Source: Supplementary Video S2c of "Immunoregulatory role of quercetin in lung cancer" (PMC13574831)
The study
The authors treat human lung cancer cell lines, mice and mouse lung slices with quercetin, a plant flavonoid, and test what it does to tumour cells and to immune readouts.

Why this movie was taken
It is one of three videos (a, b, c; apparently replicate experiments) of the quercetin-treated group in a wound healing (scratch) assay on A549 cells, a human lung adenocarcinoma line; separate videos show untreated control cells. Cells were grown in a 24-well plate, exposed to mitomycin C for an hour, scratched in a line with a 100 µl pipette tip, washed with PBS, then given medium with 50 µM quercetin and filmed at once. Single-panel phase contrast, greyscale, with no fluorescent marker; the cell-free band is the scratch, with the cell layer on either side. One image every 20 min for 20 h (61 frames). No clock is printed, and no scale bar is visible in the first and last frames.

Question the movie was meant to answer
How do the cells at the two edges of the scratch behave over 20 h in quercetin, and does the width of the gap change?

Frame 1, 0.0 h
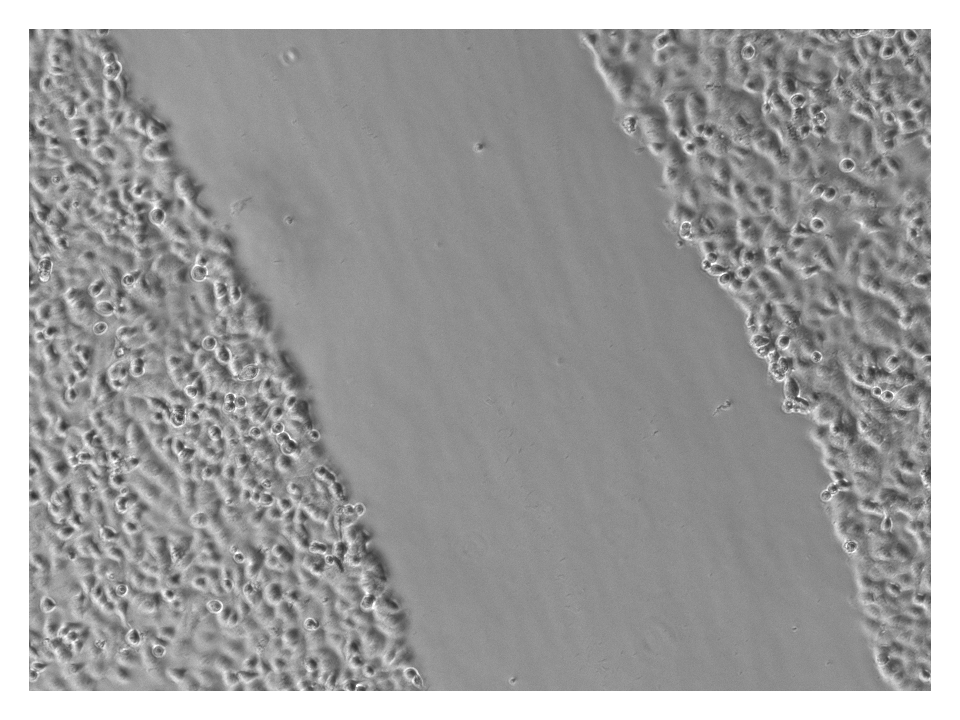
A549 cells are lung adenocarcinoma cells that keep an epithelial habit, growing as an adherent sheet held by cell-cell junctions and by integrin contacts with the plate. The scratch gives the cells along each cut a free side. In epithelial sheets generally, this loss of contact, along with signals from damaged neighbours, activates Rac and Arp2/3-driven actin assembly; marginal cells then extend flat lamellipodia, grip the substrate and pull followers behind them. Mitomycin C crosslinks DNA and should suppress division, so any closure should mainly report spreading and migration. Quercetin is known from other work to dampen several kinase pathways, including PI3K/Akt, that support motility; this movie shows treated cells only, so its effect must be judged against the separate controls.

At this moment the sheet is freshly wounded and has not visibly responded. Both margins are abrupt, without broad lamellipodia reaching into the gap, and the space between them is almost free of cells. Behind the cuts the cells are densely packed. Rounded, phase-bright cells lie along the margins, probably loosened by the tip, and others are scattered over the sheet; they could be poorly attached, dying or mitotic, which one frame cannot separate.

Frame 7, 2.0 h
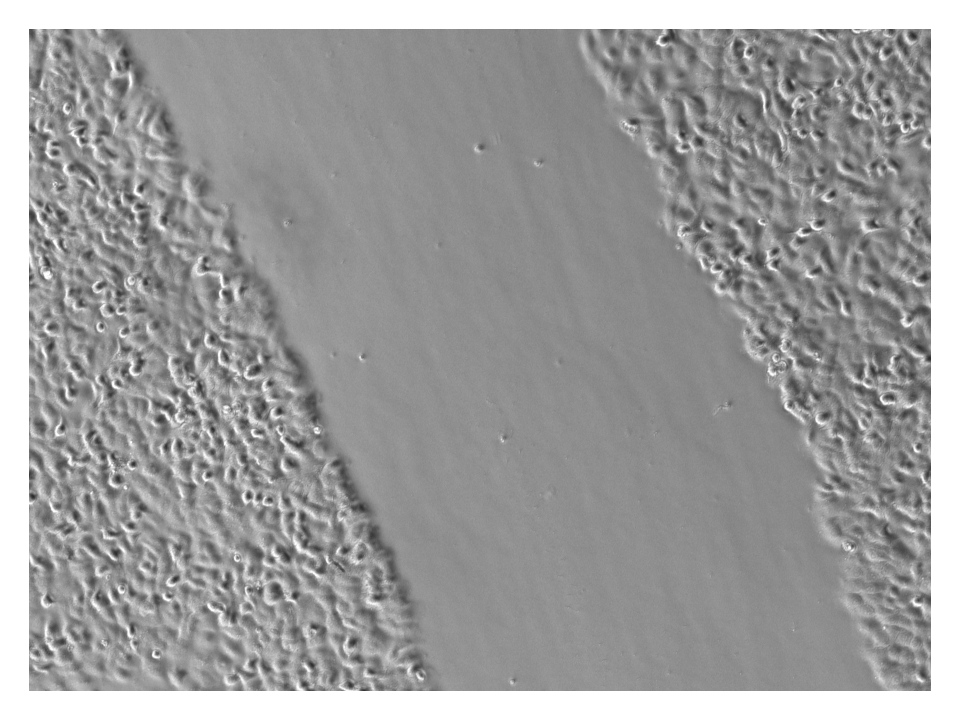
The cells at both margins have begun to occupy the free substrate, but only slightly: over most of its length each edge has moved into the gap by less than one cell width, while particles stuck to the plate stay put, so this is not stage drift. The leading cells probably gain this ground by spreading out, with actin-driven protrusion and new integrin contacts, before much travel by the cells behind. The clearest spreading is low on the right margin, where a few marginal cells now share a thin, smooth, outward-curving rim, consistent with a broad lamellipodium; the left margin shows no such veil yet. No cell has left the sheet, and a slow start of this kind cannot be credited to quercetin.

Many of the rounded, bright-rimmed cells seen along the cuts and over the sheet are no longer evident, most changing within the first hour. Some have probably reattached and flattened, and loosened ones may have floated off; a focus shift during that hour also weakens the bright rims, so I would not count survivors from this. The sheet itself remains continuous, with no widespread detachment after two hours in the drug.

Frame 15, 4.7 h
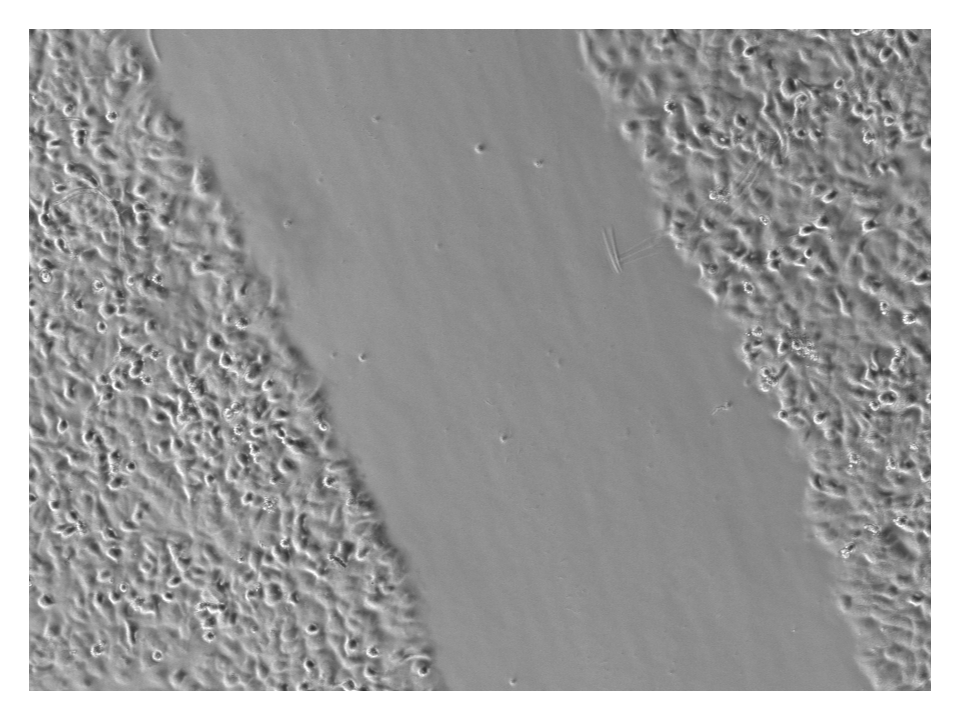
The marginal cells are still moving into the gap as a joined front, now with clearer protrusion on both sides. Thin, fan-like veils extend from parts of the left margin by 4.3 to 4.7 h, and low on the right margin a broad, smooth-edged veil moves outward, consistent with lamellipodia. That right-hand stretch gains most, roughly half to two thirds of a cell width; elsewhere each edge gains about a third of a cell width or less, so the gap narrows only slightly. No cell breaks away, so junctions probably still hold leaders to followers. The cells retain the machinery for migration in quercetin; whether they use it more slowly needs the controls.

Within the sheet, more cells or small clusters look bright and speckled, notably near the right margin, where one rounded cell breaks into a patch of small beads. This could be blebbing in early apoptosis, or debris collecting on living cells; the sheet shows no broad loss.

Thin, kinked, paired strands lie across the right sheet and reach into the gap from 2.7 h, then swing. Their length and bends suggest fibres, and an untreated well carries a loose strand bundle too, so they are weak evidence for precipitated quercetin, although it dissolves poorly in water and crystals cannot be excluded.

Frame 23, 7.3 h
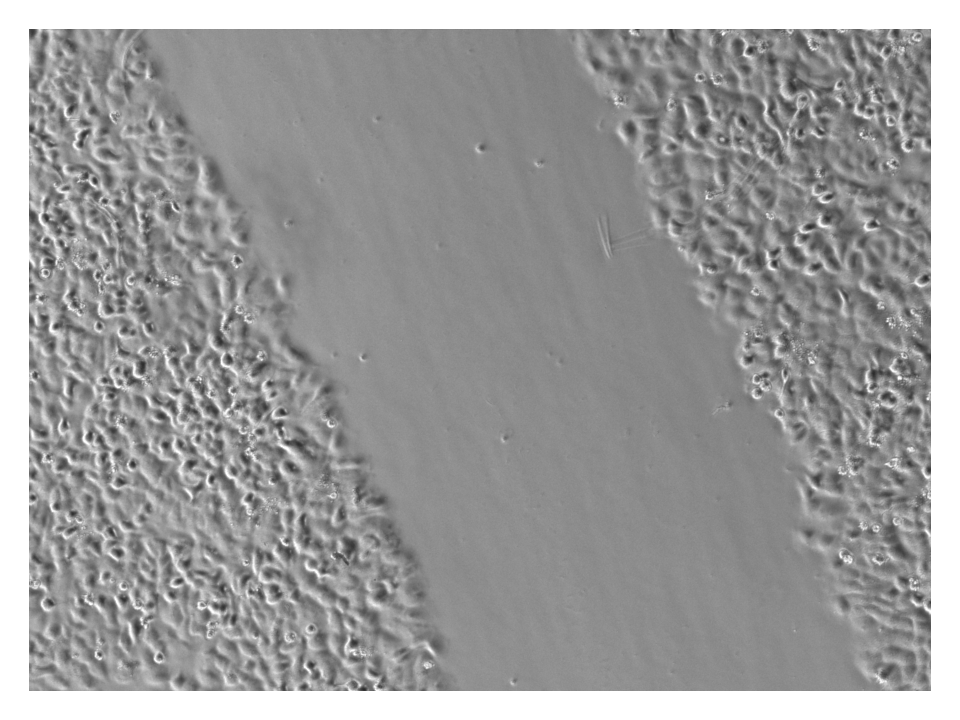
The marginal cells keep crawling into the gap as a joined front, slowly and without an obvious speed-up. Over these 2.6 h each edge gains up to about one cell width in places and almost nothing in others, so the gap remains wide. Along the left margin, the leading cells now extend more ragged, pointed protrusions, and some lie lengthwise toward the free space, which suggests front-rear polarity. The cells just behind part of this edge look flatter, probably because the leaders' pull is stretching them through intact junctions. No cell has broken away.

More speckled, bright clusters dot both sheets, clearest from about 5.7 h; slight focus changes make them flicker, but several persist. Progressive blebbing and death in some cells is plausible, with debris or precipitate on living cells the alternative. Neither sheet has opened holes, so any loss is scattered.

The needles shift and tilt while plate particles stay put, so they are not firmly stuck down; crystals or fibres both still fit.

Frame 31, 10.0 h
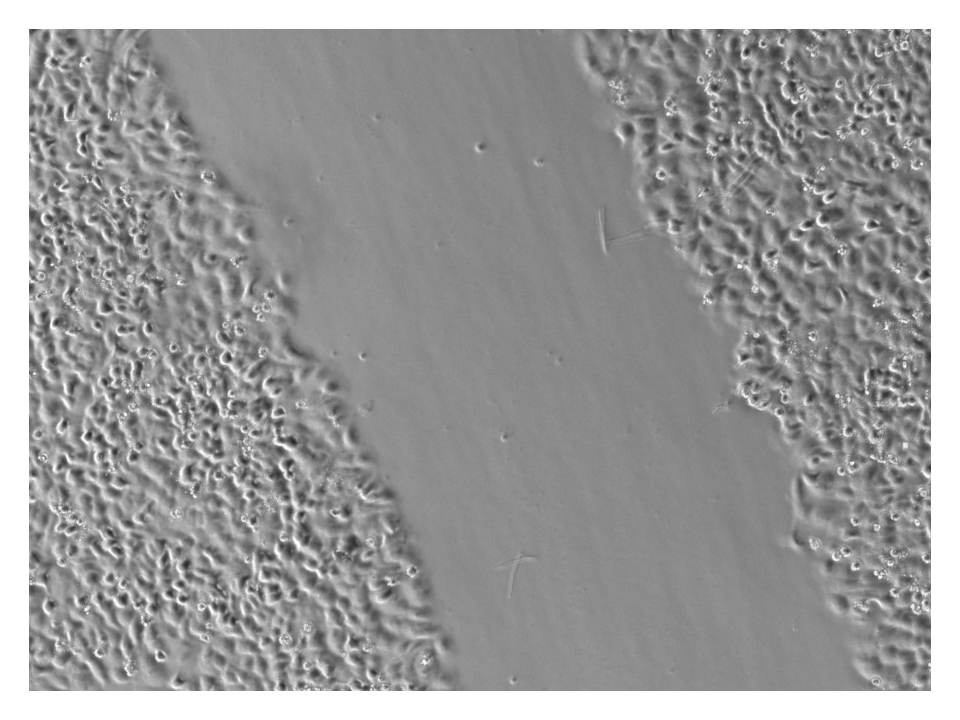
The two sheets are still advancing as joined fronts at the same slow pace: most of each margin gains about a third of a cell width in these 2.7 h, so the gap stays wide at the halfway point. The clearest gain is midway along the left margin, where pointed leading cells move forward by more than half a cell width. On the right margin a clump of cells bulges outward by a little less and, further along, the leading cells hold their broad, smooth-edged front, consistent with spread lamellipodia, with little gain. Protrusion therefore continues, but little of it becomes travel, perhaps because adhesion turnover or traction is weak, or because the packed followers yield slowly. Quercetin could contribute; only the controls can show that.

Small rounded bodies and speckled clusters are more evident in both sheets, including a group just behind the left edge. Their abrupt brightening at 8.3 h is partly a focus shift, but many persist, which fits scattered blebbing or death, or debris on living cells. Both sheets remain continuous.

A three-armed strand cluster drifts into the gap by 9.7 h and has moved by 10.0 h, so it is loose; fibre or precipitated quercetin both remain possible.

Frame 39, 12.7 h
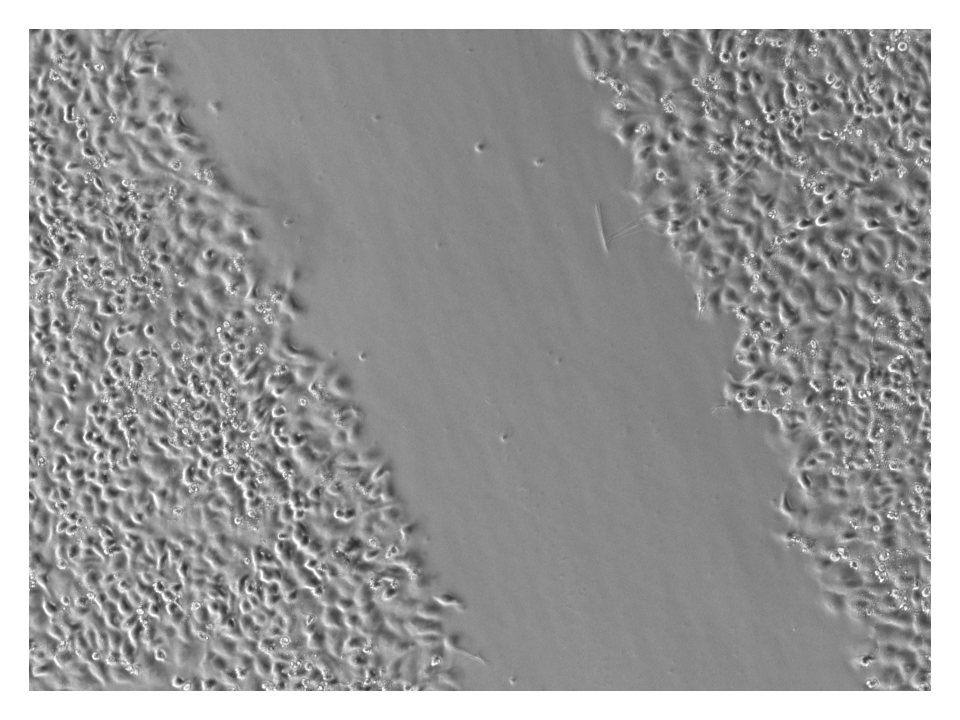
The marginal cells are still creeping forward together, gaining at most about one cell width in places and almost nothing elsewhere, so the gap remains wide. The left front becomes more ragged: by 12.3 to 12.7 h a cell near its lower end reaches into the gap, while others extend short points. On the right, the broad, smooth front seen at 10.0 h is now narrower and more curved, with little net gain. Its lamellipodium has probably been remodelled, so protrusion here is not being steadily converted into travel. No cell has clearly separated.

Small granular bodies become denser within the left sheet by 12.7 h. Focus changes explain the transient brightening at 10.3 and 11.3 h, but the later clusters recur at the same sites. Blebbing and fragmentation of dying cells is plausible, as is precipitate; both sheets remain continuous.

The loose needle cluster leaves mid-gap by 10.3 h, and a similar thin object then stays by the lower left margin. It is probably the same material lodged there, not a cell protrusion.

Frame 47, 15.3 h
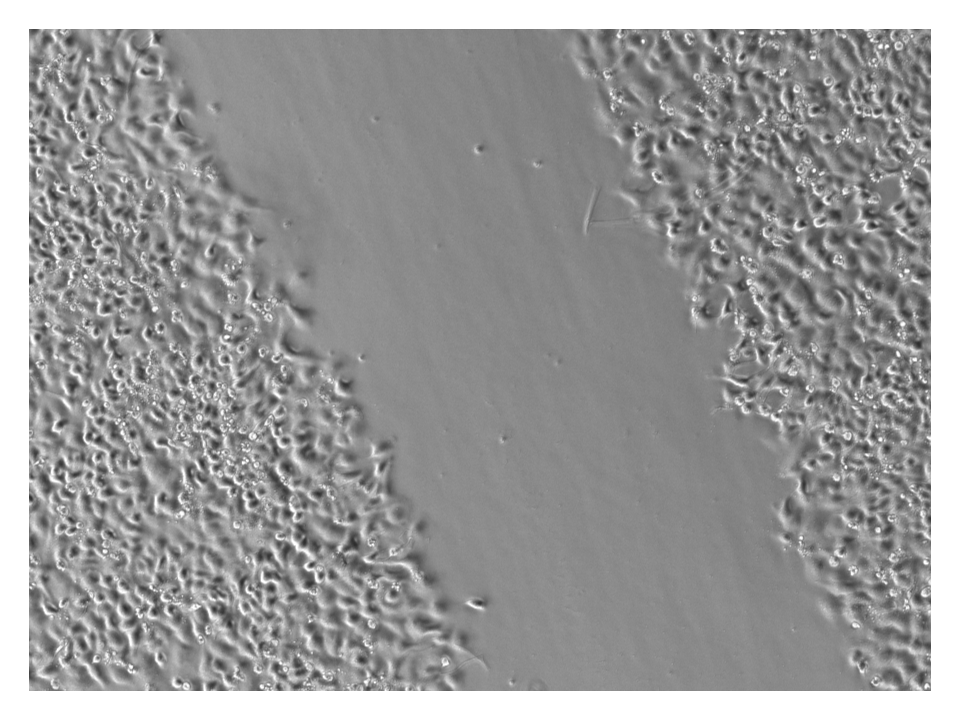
One cell now appears to have left the joined front. The lower-left cell that was reaching forward at 12.7 h stretches into a spindle by 13.3 h and is clear of its neighbours by 14.0 h. Its tip has then moved ahead by about one cell width; afterwards it shortens, small and bright-edged, changing shape with little further travel. It probably broke its junctions while pulling forward, but its failure to spread also fits poor adhesion or early death. The other marginal cells stay joined and gain only a fraction of a cell width, so the gap is still wide. Several on both sides have become narrower and more pointed. In the middle of the right margin, neighbours are drawn into thin arcs around the first small, smooth spaces by 15.0 to 15.3 h, suggesting local pulling or partial retraction rather than broad lamellipodial spreading.

Small rounded bodies remain clustered behind the left edge. A focus shift explains their flare at 14.0 h, but their persistence keeps scattered death, or debris, plausible. Deeper in the right sheet a small, smooth patch appears between cells after 14.7 h, bordered by speckled bodies, possibly an opening left by retracting or dying cells, or one very flat cell. The strand beside that sheet swings further, so it remains loosely held.

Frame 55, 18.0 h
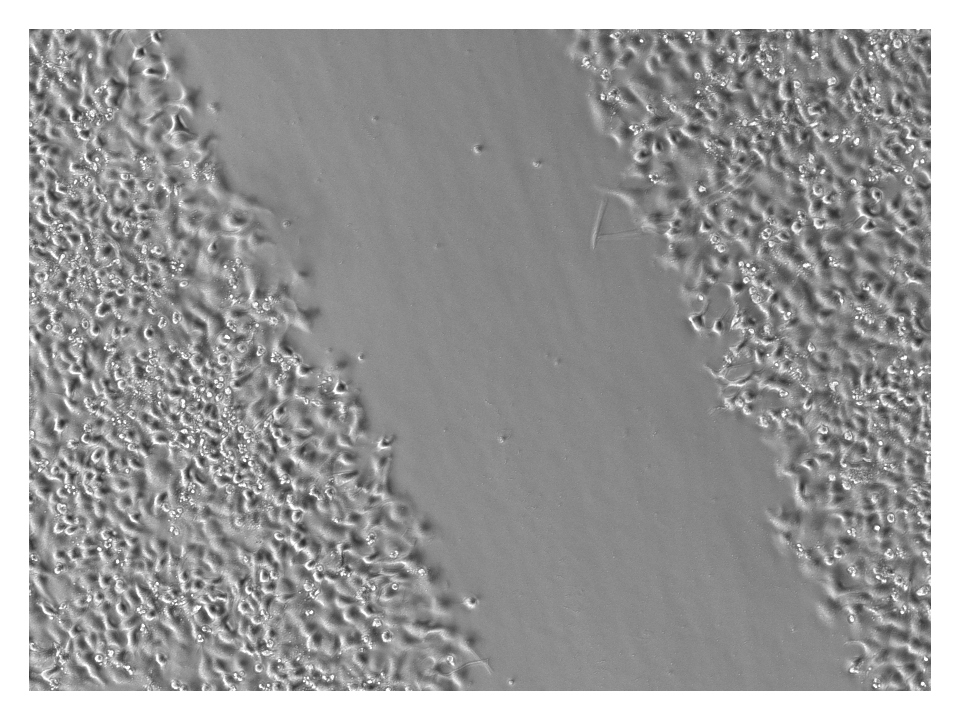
The marginal cells keep creeping, somewhat more slowly than before: each front gains only about a quarter of a cell width in these 2.7 h, so the gap stays wide. They are still active. On the right, cells near the middle of the margin pull apart into a looser, arched arrangement around smooth spaces, already clear by 16.3 to 17.0 h, and upper-left leaders become more spindly and star-shaped. Contractile pulling on partly loosened junctions probably explains this, though very flat lamellae could fill the spaces. Most of this shape change is not producing net advance.

The separated lower-left cell shrinks and rounds by about 15.7 to 16.3 h and then stays that size without travelling, which favours failing adhesion or early death over productive single-cell migration. The smooth patch inside the right sheet is smaller by 18.0 h, so it is not an expanding hole.

Small bright bodies go on becoming more numerous. Sharper focus contributes, but persistent clusters remain compatible with scattered death or debris. The sheet holds together, so widespread detachment does not explain the poor closure.

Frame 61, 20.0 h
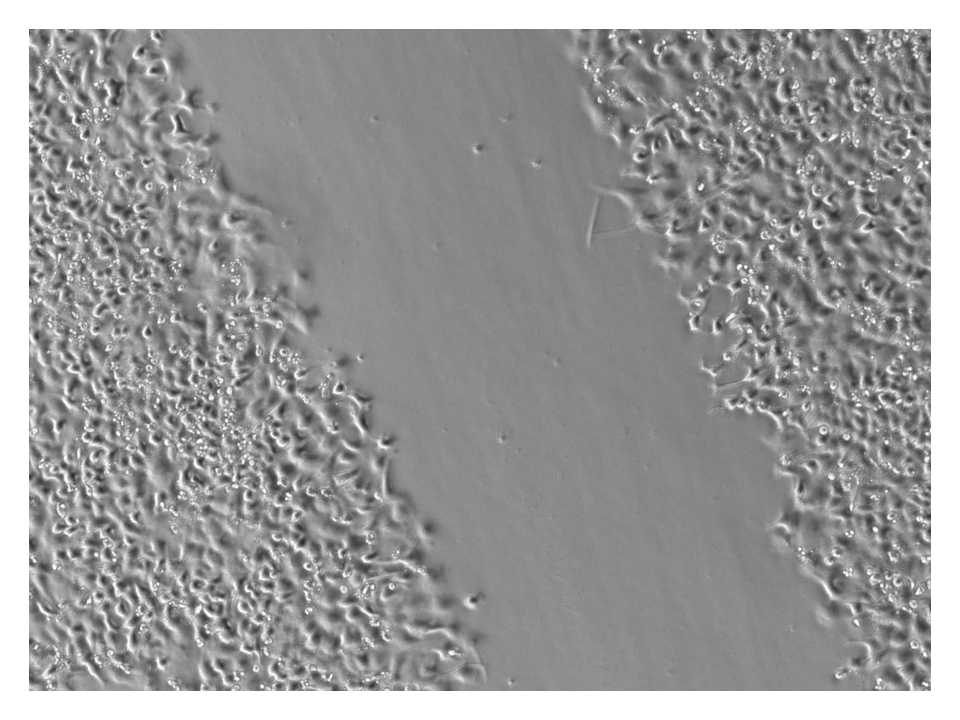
The marginal cells end the movie essentially stalled. The left front makes no measurable net advance in these last 2 h and the right front only about a tenth of a cell width, so the scratch remains wide open at 20 h after losing a little under a fifth of its width, just over half of that in the first 10 h. The cells are not inert: in the middle of the right margin they keep their arched arrangement, and the second smooth space, already present at 18 h, has widened while the strands that bound it have drawn thin. Their persistence and gap-like texture favour real openings bridged by stretched cells, probably under contractile tension, over flat lamellae. Pulling without sustained forward spreading would explain shape change without closure.

The separated lower-left cell stays put, compact and bright-edged. Bright bodies persist without a clear increase, their flicker following focus, so they do not show a late wave of death. Both sheets remain attached. Limited migration thus explains the open gap better than cell loss, but whether quercetin, mitomycin C or this line's own slowness limits it requires the untreated controls.

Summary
A549 cells form an adherent epithelial sheet. A scratch gives the cells along each cut a free side, where they can protrude over bare substrate, grip it and pull the cells behind them. Mitomycin C should suppress division, so closure here mainly reflects spreading and crawling.

At 0 h the margins are abrupt. By 2 h marginal cells begin to occupy free substrate, with a broad, smooth veil low on the right front, and by 4.7 h thin veils, consistent with lamellipodia, extend from the left front too. Both fronts then creep forward, still largely joined, at a nearly constant slow pace until about 15 h, slow down, and almost stop after 18 h. The right-hand veil is largely remodelled by 12.7 h. Leaders become narrower and more pointed, one cell separates at the lower left by 14 h, and from about 15 h cells in the right margin arch around smooth spaces that persist to 20 h, probably under contractile tension.

Speckled bodies accumulate, possibly from scattered cell death or debris, but both sheets stay attached.

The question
In quercetin, both edges advance slowly and unevenly, mostly as joined fronts, and the gap narrows but stays wide open. It loses a little under a fifth of its width (17 to 20%) in 20 h, about two cell widths from each side. Just over half of this is gained by 10 h, and very little after 18 h.

This movie alone cannot show that quercetin slowed closure. Measured the same way, the untreated A549 videos lose about 56, 55 and 33% of their gap area (S1a to c), and the treated replicates about 41 and 43% (S2a, b), against 18% here. That points to slower closure in quercetin, but the ranges overlap, starting gaps and cell density differ, and there is one field per replicate.

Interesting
1. Marginal cells change from a fairly smooth front to pointed, star-shaped leaders, with openings between them on the right (10 to 20 h). Pointed leaders and separated cells also appear in untreated videos, so this is not specific to quercetin; weakened junctions, or contractility outlasting protrusion, could produce it. The shape change is clear; the cause is uncertain. E-cadherin and F-actin staining, traction measurement and ROCK inhibition, with and without quercetin, would separate these.

2. The two fronts gain almost the same ground overall, while neighbouring stretches of one front differ several-fold. Local tip damage, cell density or a few effective leaders could cause this. I am fairly sure of the pattern in this field. Several fields, barrier-made gaps without scraping, and tracking of leader cells would test it.

3. Loose strands appear from 2.7 h, and speckled bodies increase in the sheets. Untreated wells show a similar rise in bright bodies, and one holds a loose strand bundle, so neither is good evidence for precipitated quercetin or for death caused by it. Shared causes such as mitomycin C, scratch debris or fibres are plausible. Cell-free quercetin medium under polarised light, and annexin V or caspase-3/7 dyes alongside vehicle controls, would decide.

